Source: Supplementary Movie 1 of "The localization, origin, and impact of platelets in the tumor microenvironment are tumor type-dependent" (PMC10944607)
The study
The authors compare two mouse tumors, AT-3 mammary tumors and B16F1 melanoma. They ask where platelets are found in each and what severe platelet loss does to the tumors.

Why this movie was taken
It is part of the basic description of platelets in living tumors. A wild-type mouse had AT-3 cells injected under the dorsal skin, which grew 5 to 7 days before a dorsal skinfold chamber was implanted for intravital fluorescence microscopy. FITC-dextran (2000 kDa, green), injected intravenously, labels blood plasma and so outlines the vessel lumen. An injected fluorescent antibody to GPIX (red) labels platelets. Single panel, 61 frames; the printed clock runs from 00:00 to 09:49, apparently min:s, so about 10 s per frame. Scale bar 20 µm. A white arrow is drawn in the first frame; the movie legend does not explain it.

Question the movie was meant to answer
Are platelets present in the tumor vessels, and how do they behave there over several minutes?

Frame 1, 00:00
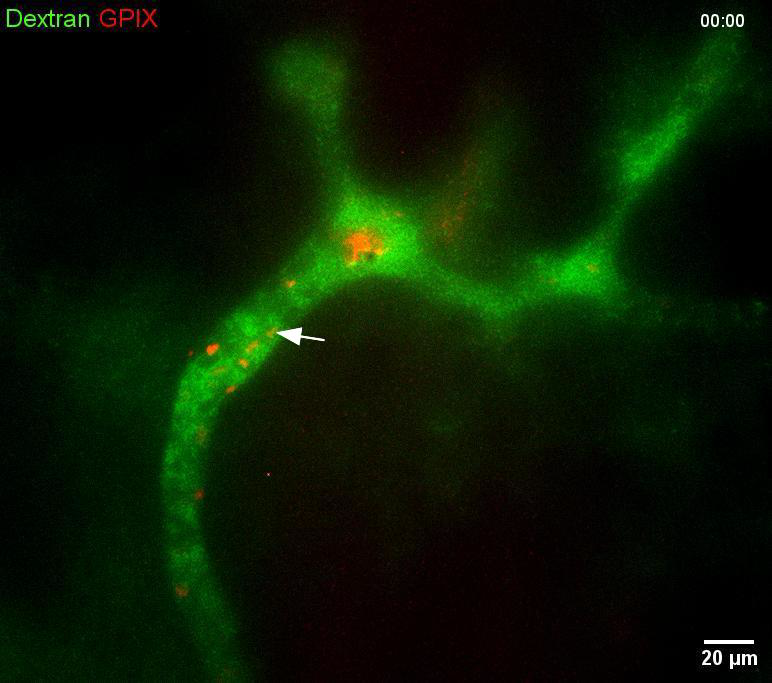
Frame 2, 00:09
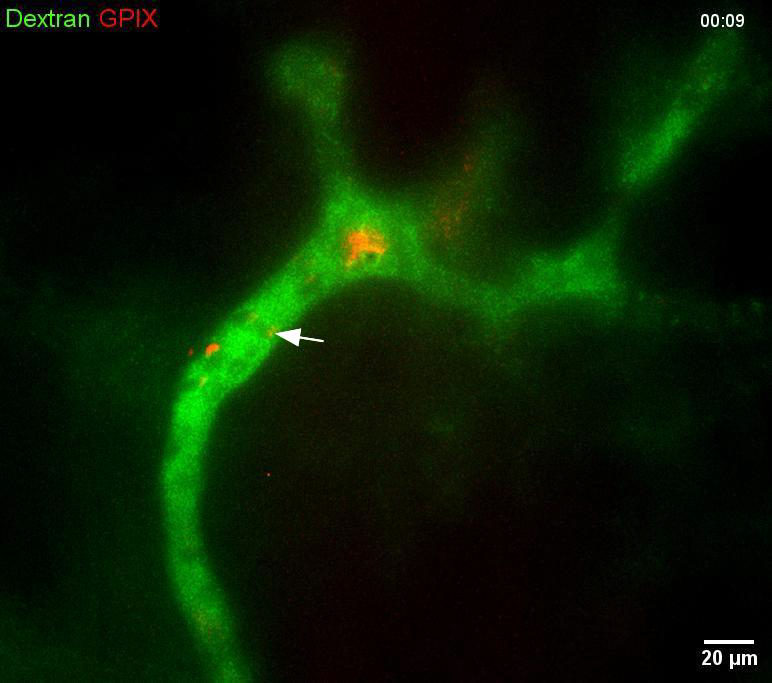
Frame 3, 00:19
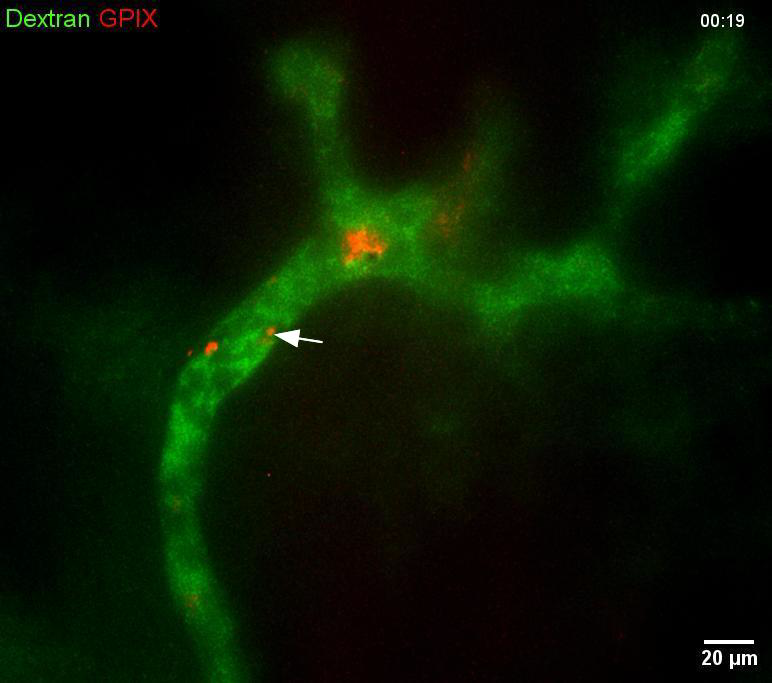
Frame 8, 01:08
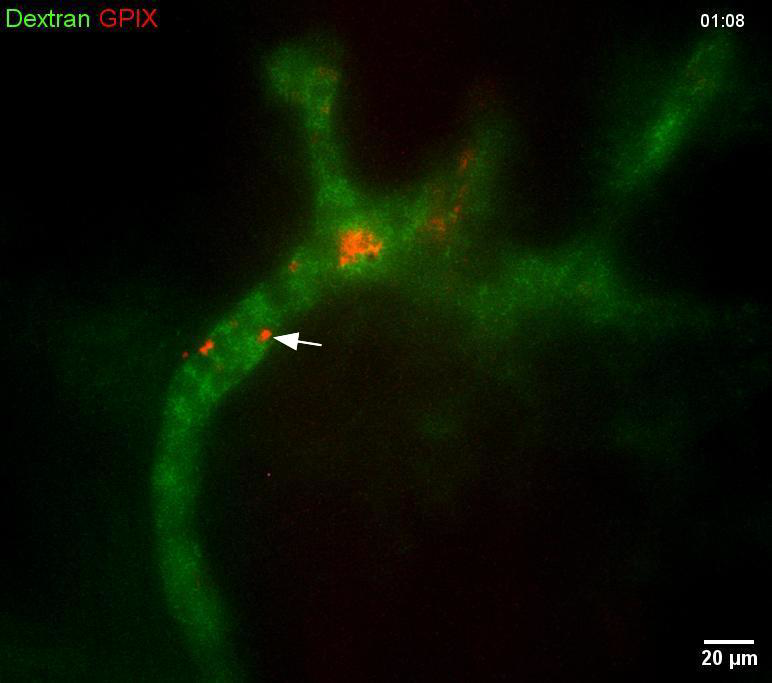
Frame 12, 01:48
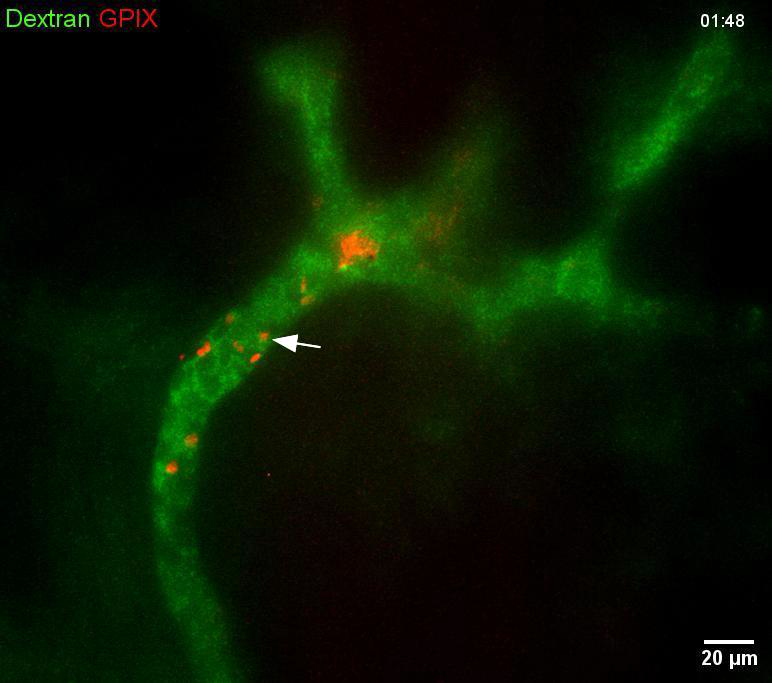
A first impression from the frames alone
The apparent platelet pulses may be a readout of stop-and-go flow rather than changing platelet number. Seen: many compact platelets often appear when plasma is broken into cell-sized dark patches (01:38-01:48, 02:56, 08:21), and few when plasma is bright and smooth (00:09, 02:17). At 00:09 the held outer-wall body is still sharp, so defocus alone does not explain the smooth state. Established: cells moving far during an exposure smear and can fall below detection, and intermittent flow is known in tumor vessels. Inference: slow phases could make both red-cell shadows and transiting platelets visible, while fast phases erase both. The alternative is a real change in hematocrit and platelet content. The link is imperfect: visitors are present in smoother plasma at 02:47 and 03:55, and tissue motion smooths some dextran frames.

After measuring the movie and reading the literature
Platelet count snapshots do not track plasma graininess
In one mouse breast-tumor vessel the number of passing platelets varies from frame to frame, but it does not follow how grainy or smooth the plasma looks, and the missing platelets do not reappear as a blurred glow, so simple blurring by faster flow is unlikely to be the main cause.

A vessel in a living AT-3 tumor holds a few platelets on its wall, while many more are seen once and are gone ten seconds later. The first reader proposed that these visitors only seem to pulse because flow stops and starts: slow blood would show both red-cell shadows in the dextran and sharp platelets, and fast blood would blur both away. Speed was never measured in this vessel and cannot be measured from this file, so stop-and-go flow itself remains untested. What can be tested is its two predictions.

The ingredients are real. Dextran changes between cell-patterned and smooth or streaked, and held platelets remain sharp in the three smoothest frames. Visitors vary from none to eight per frame. That is only modestly more than chance: variance/mean is 1.55, and 1.39 without frame 1.

First prediction: grainy frames should hold more visitors. In 53 usable frames they do not (rho -0.11; interval -0.39 to 0.20). The 13 smoothest frames average 3.6 visitors and the 13 grainiest 2.5. The measure does respond to artificial blur along the vessel. Movie 3 shows no link either, a weak negative because focus affects its texture.

Second prediction: a smeared platelet spreads its light but does not lose it. Red between spots in the 20 low-count frames should then exceed that in the 14 high-count frames by about 1.8 to 2.7 units. The difference is -0.30 (interval -1.14 to 0.33), and only 4 of 20 low-count frames exceed the high-count median. Video compression could still hide faint smear.

The simplest remaining account is that each frame is a fresh draw of a few platelets in transit. Only 1 of 115 visitors was found again in place. In other AT-3 vessels in Movie 1, filmed at 20 frames per second, platelets cross within seconds, and flux has no inverse relation to speed in 3 of 3 vessels, though the speed fits are noisy. Counts there were not clumped frame by frame, so clumping is not a general feature.

One result speaks for the reader. Frames with dextran streaked along the vessel hold fewer sharp platelets (rho -0.41, best of twelve tests; 0.5 against 1.8 per frame). It weakens to -0.29 without two frames and is not significant in the second half. Flow may bias counts a little in this vessel.

The source paper describes firm adhesion, with no flux or velocity in the passages and Fig. 3 examined. Fluctuating red-cell flux in mouse tumors has long been known. This is a caution about slow sampling.

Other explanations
Tests needed: speed measured in this vessel at high frame rate (cannot be run on this file); texture-count correlation (run, negative); signal conservation (run, negative within clipping limits).
1) Stop-and-go flow blurs platelets away and smooths plasma (reader): 10% as main cause; about 25% as a minor contributor. For: longitudinal streaks in frames 16 and 21 (21 is also displaced); alignment vs compact visitors -0.41 and visitor contrast vs alignment -0.32; a 40 px smear takes visitors of contrast 67-84 to 12-13, below the threshold of 18. Against: texture-count -0.11; smoothest frames hold 3.6 visitors, grainiest 2.5; no smeared red in low-count frames; visitor length unrelated to texture (0.12) or alignment (-0.18).
2) Shared real change of hematocrit and platelets: 10%. For: red content changes. Against: texture vs red -0.19, partial 0.01.
3) Focus and tissue motion: 5% as main cause. Frames 14, 21, 49 and 61 are displaced and 23-26 softened (held-body contrast 92-115); excluding displaced frames creates no link.
4) Clipping, codec or channel timing hides the link: 10%. Exposure and channel order are not given in the Methods passage.

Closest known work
PMC2033835 (opened), nearest: laser Doppler in two mouse tumors; over 50% of microregions change red-cell flux at least 2-fold in 1 h, changes lasting 6-45 min. Same: red-cell flux varies in subcutaneous mouse tumors. Differs: minutes, tissue volume, no platelets. PMC7668105 (opened in passages): tumor vessel geometry biases hematocrit; cites red-cell flux fluctuations in tumor microvessels. Differs: modelling and perfusion, no platelet counts. PMC2921873 (velocity, flux and hematocrit; seen in a reference list): could not be opened. PMC10944607 (source, opened): adhesion only. What is left as new: only a negative check that platelet count does not follow plasma texture in one vessel, which is not a biological finding.

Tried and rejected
Whole-field phase correlation under-tracked the vessel drift; replaced by following the outer-wall held body. A first pick of that body was wrong and was repeated. Windowed lag-1 speeds in Movie 1 were bounded by the excluded lags; repeated with shear fitting, still noisy. Mask bias in the alignment measure tested with equalised masks: the link shrinks little, -0.41 to -0.38. Network-wide stop-and-go: texture of stalk and right branch follows the curved segment only weakly (0.18, 0.26), and visitor counts do not co-vary between branches (-0.08, 0.09). Movie 1 counts per frame are less variable than chance (variance/mean 0.64-0.78), which does not support clumped arrival as a general feature. Total red vs count as a conservation test: dropped as main evidence because partly built in.

